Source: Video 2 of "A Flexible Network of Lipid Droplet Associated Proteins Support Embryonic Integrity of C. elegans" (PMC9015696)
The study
The authors use genetics and live imaging to ask what SEIP-1, the C. elegans seipin orthologue, and other lipid droplet associated proteins do in oocytes and embryos, including in eggshell formation. The eggshell is built in layers after fertilization.

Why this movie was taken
It is the mutant counterpart of a wild-type movie made with the same markers. Newly fertilized embryos carrying the seip-1(tm4221) deletion allele are filmed in utero, inside the adult. Magenta is mCherry::CPG-2, a chondroitin proteoglycan used to mark the perivitelline space of the eggshell. Cyan is GFP::PH(PLC1δ1), which marks the plasma membrane. A peri-embryonic space, if present, would be a nonfluorescent region between the two markers. Single merged view, spinning disk confocal, 5 s between images; the printed clock runs from 0 to about 51 min 21 s. Scale bar 10 µm.

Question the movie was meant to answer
In seip-1 mutant embryos, where are the CPG-2 and plasma membrane signals relative to each other, and how does this change, if at all, over time?

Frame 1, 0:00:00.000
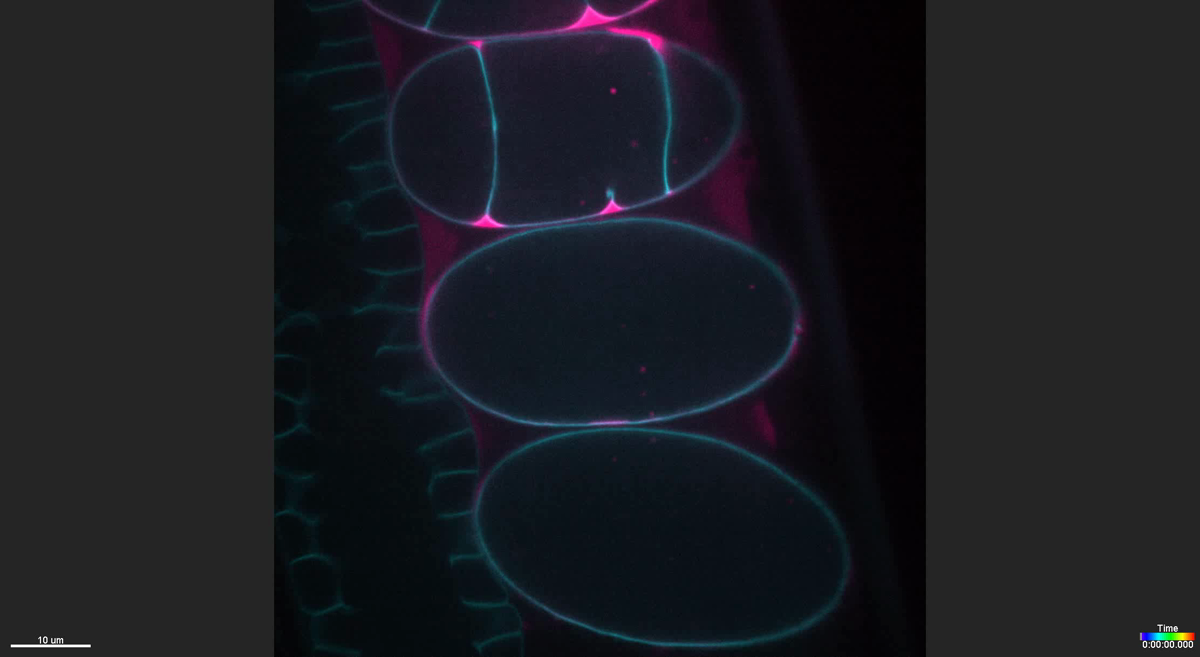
The uterus holds a row of embryos beside the mother's germline, whose membrane-bounded compartments also carry GFP::PH. After fertilization, wild-type embryos secrete CPG-2 by cortical granule exocytosis in anaphase I, beneath the outer eggshell layers; a lipid-rich permeability barrier then forms during meiosis II, and a peri-embryonic space separates it from the plasma membrane [PMC5603424]. This movie asks whether embryos lacking seipin, a lipid droplet protein, achieve that separation.

The embryos appear to be at different stages. The uppermost whole embryo has already divided, with two complete partitions and a short membrane infolding that may be a new furrow. CPG-2 fills the wedges where its cell surfaces turn inward and touches the membrane there, with no resolvable dark gap. This suggests that the peri-embryonic space is missing and that nothing keeps CPG-2 away from the cells.

The middle embryo is undivided, and CPG-2 lies unevenly against its membrane, brightest in a few patches. The lowest, probably the youngest, has only a faint trace of CPG-2 just outside its membrane. Its cortex also lacks the band of CPG-2 puncta expected if granules were still waiting to be released, so it has probably secreted already and carries a thin or dim layer, although poorly filled granules are possible. The few CPG-2 puncta inside the embryos could be unsecreted granules or internalized material. Diffuse CPG-2 between embryos probably lies in the uterine lumen. The younger embryos must be followed over time, because contact is expected early even in wild type.

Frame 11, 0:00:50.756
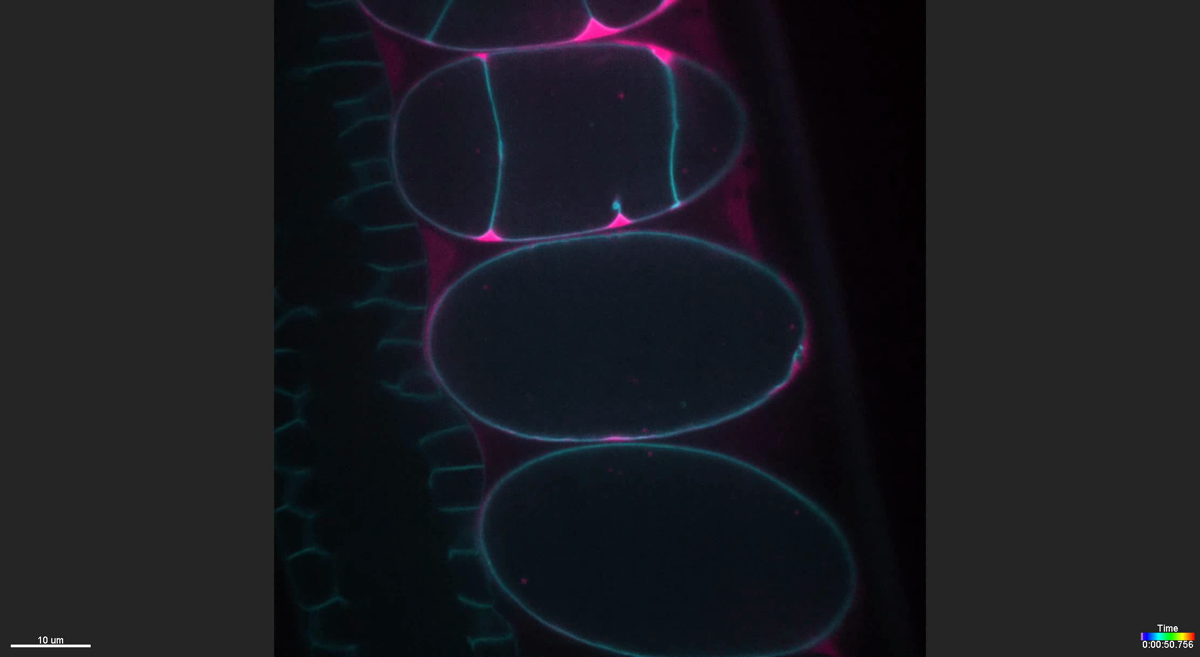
The middle embryo's surface begins to buckle at the pole facing away from the germline. The GFP::PH outline there, nearly smooth at first, develops small folds within about 20 s, and these become more pronounced by 50 s. CPG-2 fills the dents and spreads along the neighbouring surface, so wherever the membrane pulls back, proteoglycan appears to occupy the space directly, with no resolvable dark gap. This is probably local actomyosin contraction, either cortical ruffling or events around a polar body; chromosomes are unlabelled, so the two cannot be separated. CPG-2 may be redistributing into the folds rather than being newly secreted, though a small focal shift could contribute.

In the divided embryo, the short infolding barely deepens, which weakens but does not exclude the suggestion of a new furrow; a slow or stalled one, or a stable fold, remains possible. CPG-2 still fills its wedges. The lowest embryo still has almost no CPG-2 along most of its surface, giving no sign yet of widespread secretion.

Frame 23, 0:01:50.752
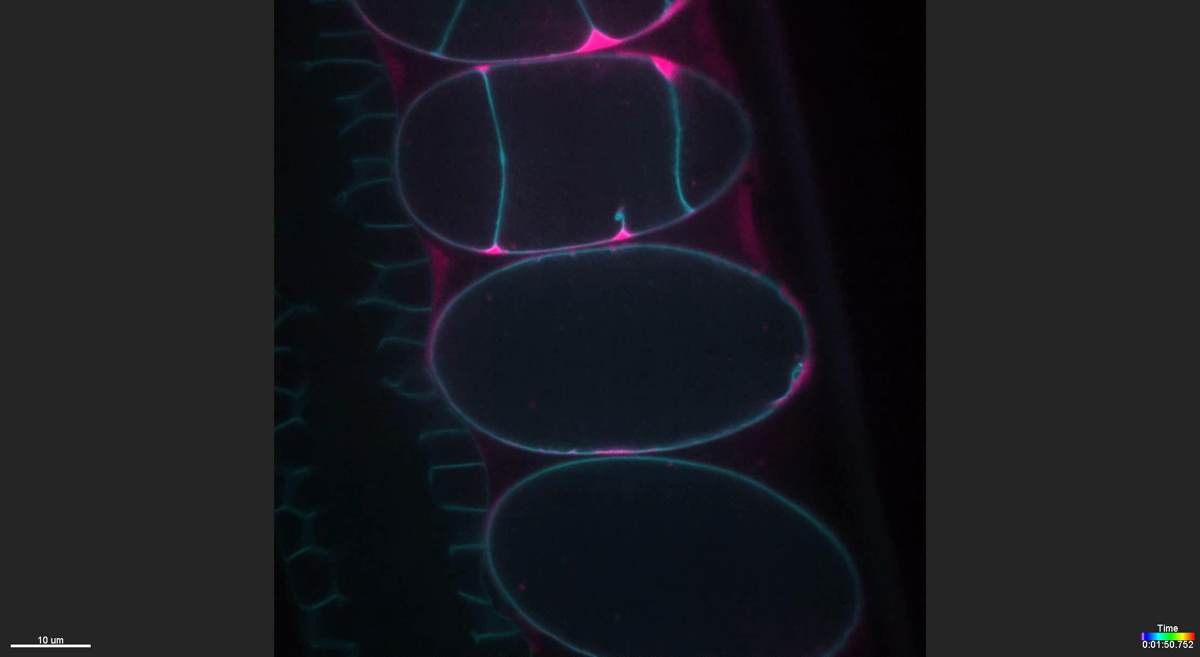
The middle embryo's cortex is becoming active over more of its surface. Folding was confined mainly to one pole, but GFP::PH now also shows shallow dents along the shoulder beside that pole, and the long sides become finely uneven. CPG-2 collects in the new shoulder dents, again with no resolvable dark gap. Such spreading suggests actomyosin ruffling, which in wild-type one-cell embryos accompanies the period after meiosis, though myosin is not labelled here. At the pole, the original fold has rounded into a small loop of membrane bordered by CPG-2. This could be a polar body or a fold curling in section, so a local polar body event and general ruffling may coexist.

In the divided embryo, the short infolding keeps its length and hooked tip, which further weakens the idea of an advancing furrow. The partition nearer the outer pole curves more at one end, perhaps from shifting tension or pressure between cells. The lowest embryo still shows no widespread surface CPG-2.

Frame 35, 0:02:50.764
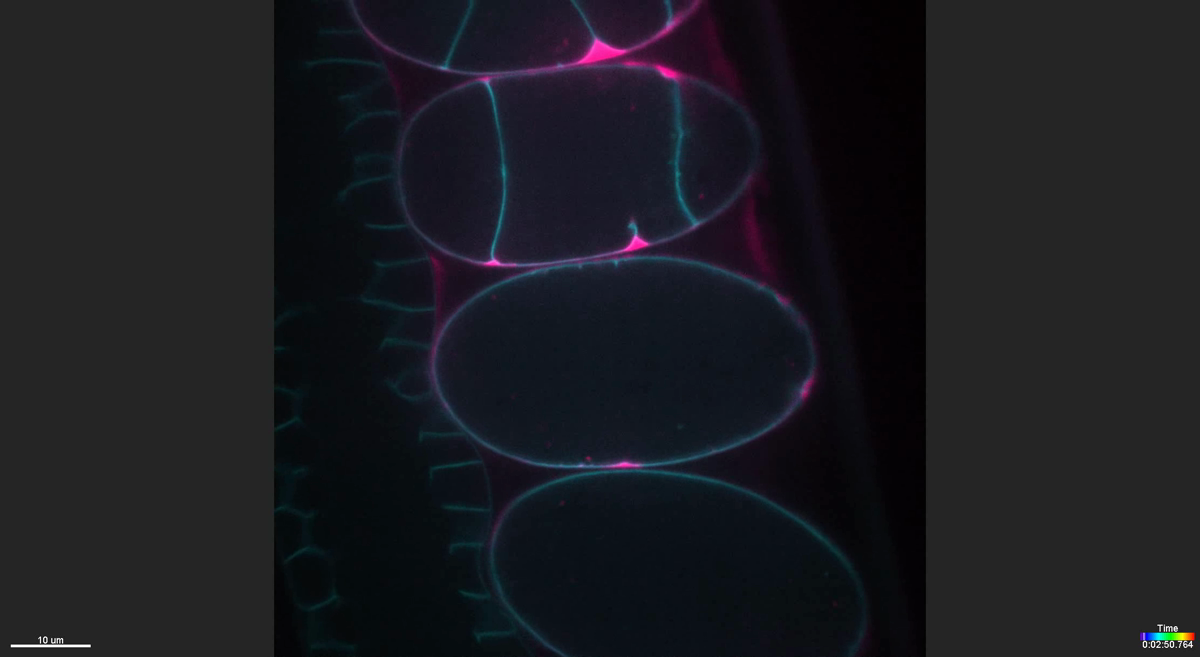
The middle embryo's cortex stays active, as expected if small contractile patches form and release. Small membrane spikes point inward along both long sides, and one beside the lowest embryo appears and then shrinks. Near it, a thin CPG-2 streak condenses into a small wedge, probably because the membrane dents locally and existing proteoglycan collects there. At the pole, the loop of GFP::PH membrane progressively flattens and is gone from the section by 2:50, leaving a compact CPG-2 deposit against the membrane. The embryos drift slightly, so a polar body leaving the focal plane explains this as well as a fold that relaxes. No dark gap opens.

In the divided embryo, the short infolding keeps its hooked tip and does not advance, but the CPG-2 wedge at its base enlarges while that at one end of the outer partition flattens, suggesting that CPG-2 remains mobile against the cells. The lowest embryo remains smooth, with little surface CPG-2.

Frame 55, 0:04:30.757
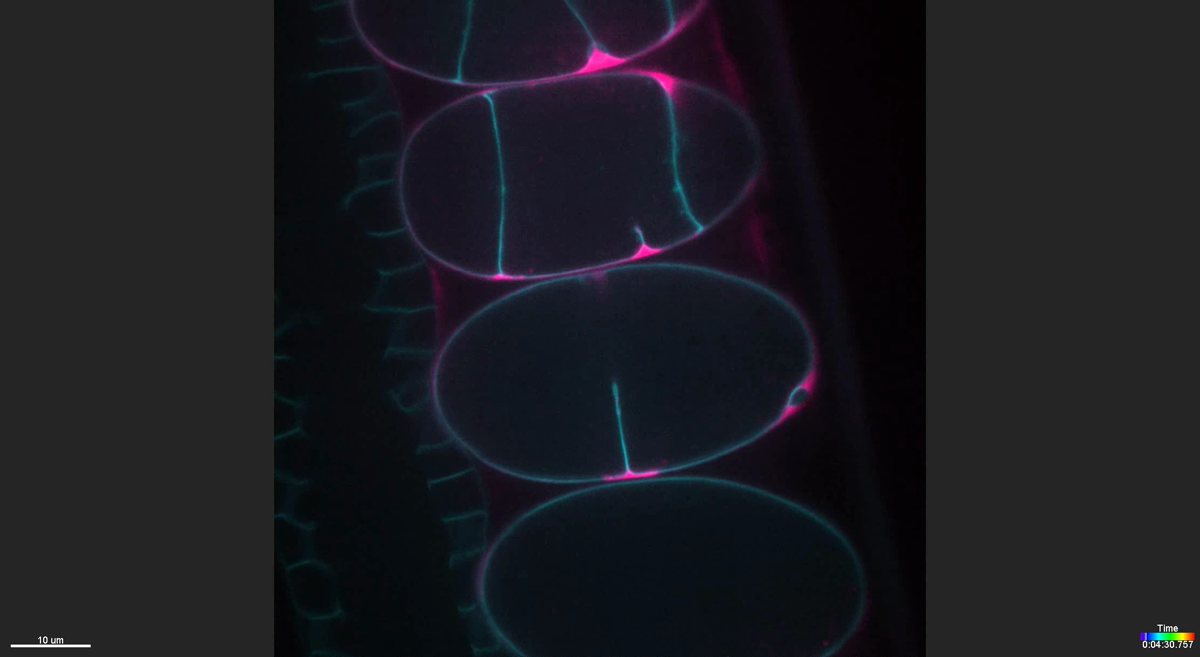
The middle embryo has entered cytokinesis. At mid-length, the small CPG-2 wedge facing the lowest embryo gains a short GFP::PH spike at about 3:25, which then ingresses about 11 µm in roughly a minute, some 40% of the embryo's width. The earlier "local dent" was therefore probably the start of this furrow, presumably driven by an actomyosin ring. Ingression is one-sided so far, as is common in wild-type zygotes; opposite it, only a hazy CPG-2 patch appears by 4:30, perhaps the ring's other side out of focus. The furrow's paired membranes look like one line, with CPG-2 collecting at the base against the membrane and no resolvable dark gap. The fine cortical spikes fade as the furrow advances.

The membrane loop reappears at the pole from about 4:10, closed and still bordered by CPG-2 on both sides. A structure that returns intact at the same place is probably a polar body moving through the focal plane.

The divided embryo's short infolding still does not advance, and the lowest embryo stays smooth without widespread surface CPG-2.

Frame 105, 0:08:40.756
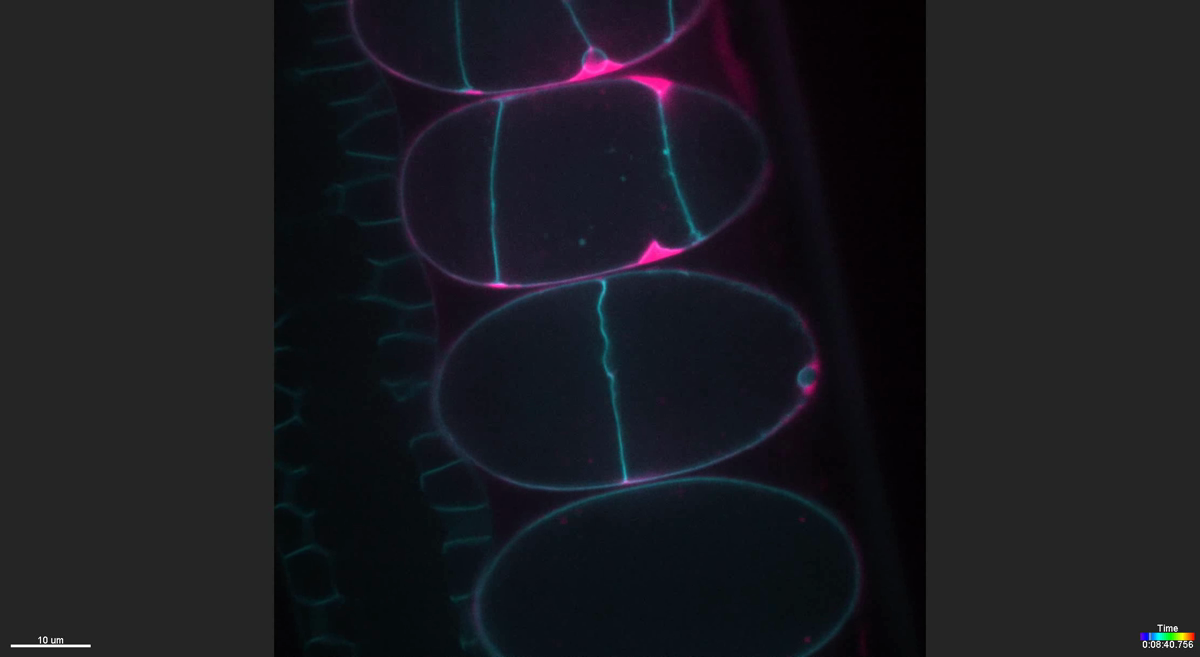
The middle embryo completes its first cytokinesis. The furrow spans the embryo by about 4:50, only some 20 s after the opposite side comes into view, and the CPG-2 wedge at that end then flattens as the daughters press together. The cell nearer the polar loop looks slightly larger, as expected if it is AB. From about 6:00 to 6:40 the partition becomes wavy, probably because contractile tension falls while its membrane area persists. In wild type, the permeability barrier and the layer beneath it form during meiosis II [PMC5603424], before this division, so the absence of a resolvable dark gap here supports a real separation defect.

The polar loop vanishes near 6:00, returns, and becomes a compact ring within CPG-2, favouring a polar body moving through focus. A similar ring appears in the uppermost, partly visible embryo's wedge.

In the divided embryo, the short infolding shortens and opens into a broader CPG-2-filled wedge, making a progressing furrow unlikely. The inner partition reverses its bow, suggesting shifting pressure or tension. The lowest embryo remains smooth, without widespread surface CPG-2.

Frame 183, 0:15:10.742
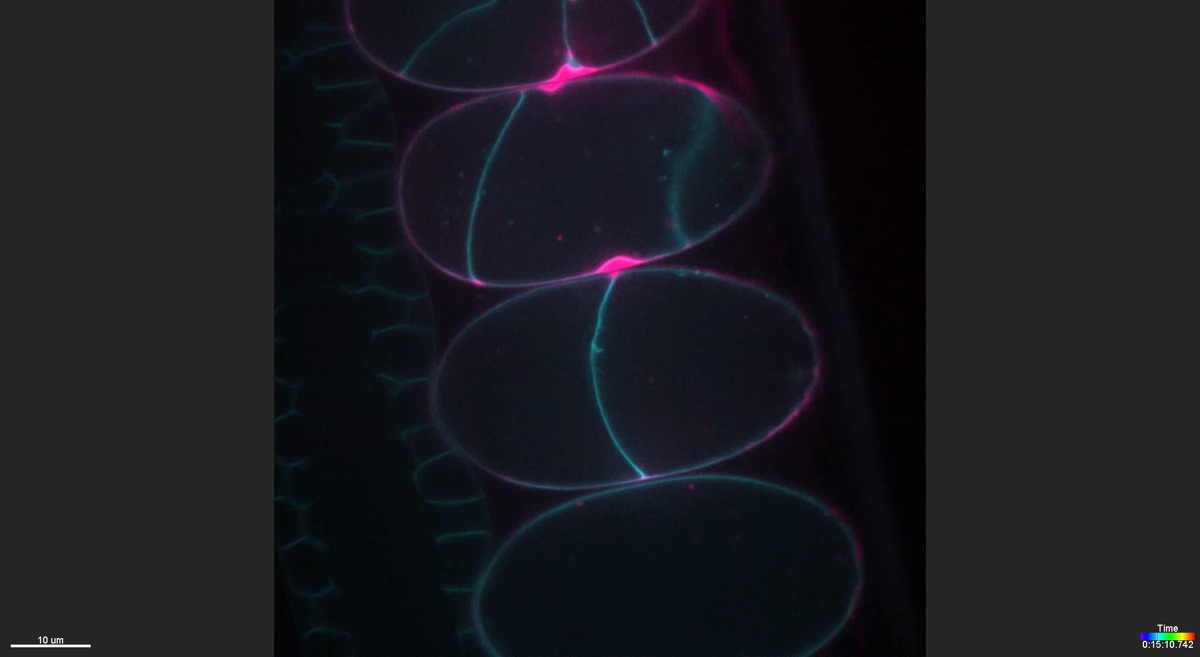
The middle embryo's two cells re-tension their contact. Its partition buckles further at first, most strongly near 10:40, as though slack membrane keeps gathering after cytokinesis; it then straightens and bows smoothly by about 1 µm toward the presumed P1 late in the interval, as expected if the presumed AB stiffens and rounds toward mitosis. No chromosome marker tests this. The polar ring leaves the focal plane by about 10:50, while patchy CPG-2 remains against the finely rough membrane around that pole, with no resolvable dark gap.

In the divided embryo, the central cell pushes the inner partition outward, while the outer one blurs into a broad band, probably because that contact tilts through the optical section. Nearby GFP::PH dots and strands could be membrane protrusions seen obliquely or internalized membrane. The CPG-2 wedge facing the middle embryo flattens into a sheet, then gathers as a dome nearer mid-length, so the proteoglycan apparently flows where cell surfaces yield.

The lowest embryo still lacks a bright CPG-2 layer. Fifteen minutes without a visible wave of secretion fits an embryo that secreted before filming and carries only a thin layer pressed against its membrane.

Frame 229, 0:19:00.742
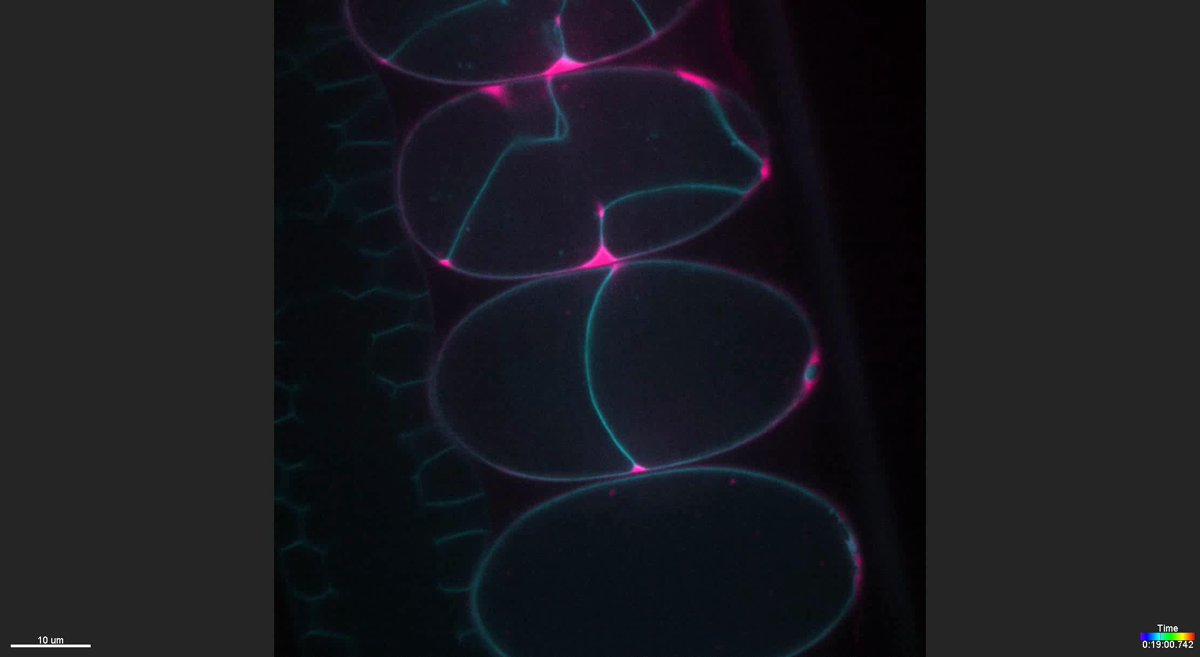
The divided embryo's central cell now appears to be in cytokinesis. From about 16:10 a membrane kink dips from the CPG-2 wedge facing the upper neighbour; the opposite wedge sharpens from about 17:00, then sends in a spike by about 18:00. By 19:00 the two infoldings, about 7 and 6 µm deep, nearly face each other with their tips about 10 µm apart, presumably pinched by an actomyosin ring dragging attached neighbours' contacts inward. Cell rearrangement through the focal plane could also contribute. CPG-2 follows the lower infolding to its tip, so the proteoglycan can enter spaces between cells without a resolvable dark gap.

The blurred outer contact resolves into two arcs, with the central cell reaching the outer pole between two outer compartments. My tilted-contact reading was incomplete: the outer cell may have divided, or a second cell entered focus.

In the middle embryo, the polar ring returns within CPG-2, while the partition smooths and remains bowed, still uncleaved. The lowest embryo's outer pole becomes locally rough and gains a small CPG-2 patch, perhaps early cortical activity or a polar body.

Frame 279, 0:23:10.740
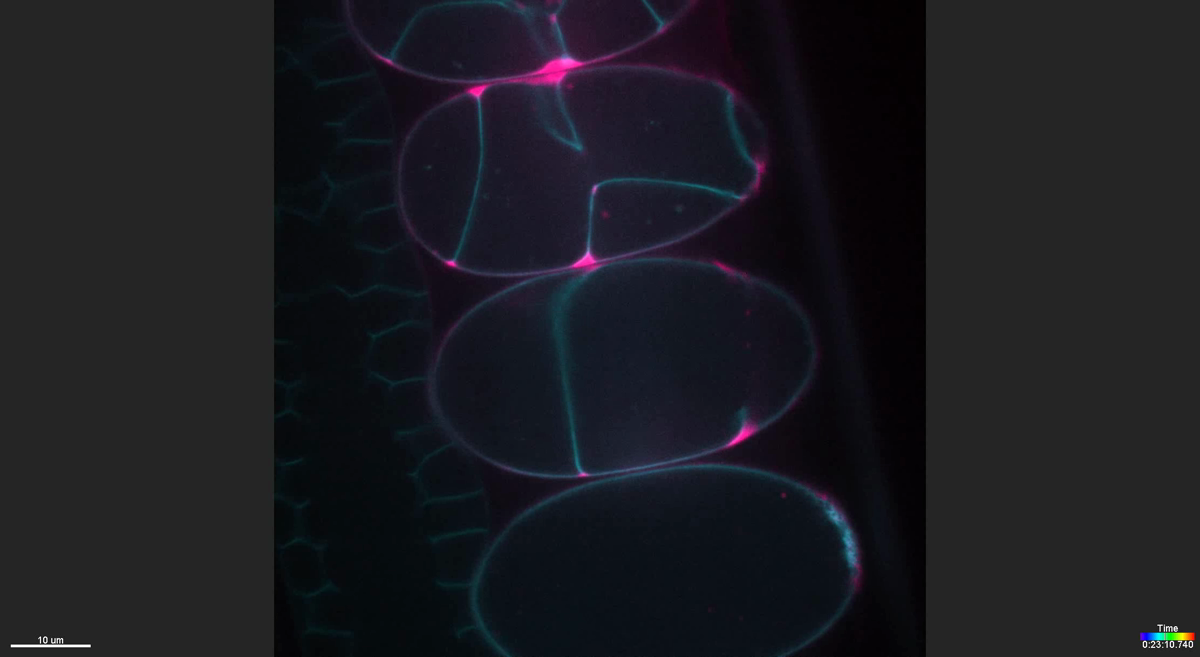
The middle embryo's contents shift inside the eggshell. Its partition straightens and its end facing the lowest embryo slides about 7 µm toward the presumed P1, while a thick CPG-2 crescent and the polar ring within it move from the pole along presumed AB's flank; the ring leaves focus near 22:00. The partition's other end blurs, so this is probably a three-dimensional roll or skew, perhaps as AB enters division. By 23:10 a CPG-2 wedge with a short membrane projection sits on that flank and a small deposit lies opposite, probably a starting furrow. No dark gap opens as CPG-2 moves with the surface.

In the divided embryo, the inner partition separates from the upper infolding, leaving a V-shaped membrane pocket, perhaps the edge of a cell lying partly out of plane. The two infolding tips approach from about 10 to 5 µm apart, with CPG-2 at the lower one. They do not meet yet, but steady approach fits slow or obliquely viewed cytokinesis; cells rearranging through focus could contribute.

The lowest embryo's outer pole gathers a dense, rough GFP::PH patch with CPG-2 at both its edges, brightest around 21–22 minutes. Local cortical folding like that first seen in the middle embryo could produce it, with existing proteoglycan collecting beside the folds, though polar body formation remains possible.

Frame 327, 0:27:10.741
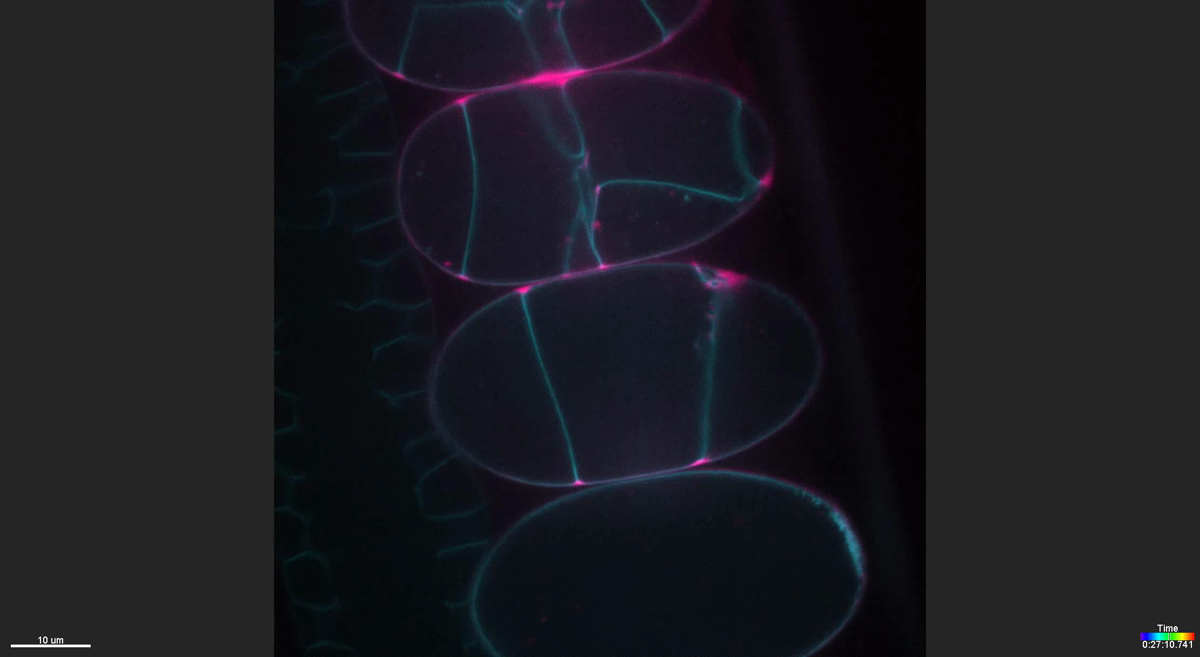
The presumed AB cell completes cytokinesis, so the deposits noted at 23:10 did mark a furrow. A GFP::PH spike grows from the flank facing the lowest embryo, a CPG-2-filled fold enters from the opposite flank by 24:30, and a partition spans the cell by about 25:10. The neighbouring partition refocuses and its end facing the divided embryo slides about 5 µm toward presumed P1, probably as the dividing cell elongates and skews within the eggshell. Small membrane loops and CPG-2 puncta appear at the new contact's end facing the divided embryo, within CPG-2. They could be trapped surface folds or the polar ring, which was last in focus on the opposite flank. No resolvable dark gap opens.

In the divided embryo, the infolding tips close to about 3 µm, both carrying CPG-2, and faint membrane bridges them by about 26:30, as expected if the central cell is finishing cytokinesis. The base wedge flattens as its membranes splay apart; the dark triangle between them is bounded by GFP::PH, so it is probably a sliver of cell rather than peri-embryonic space.

The lowest embryo's rough patch spreads along its shoulder, favouring cortical folding, without widespread bright CPG-2.

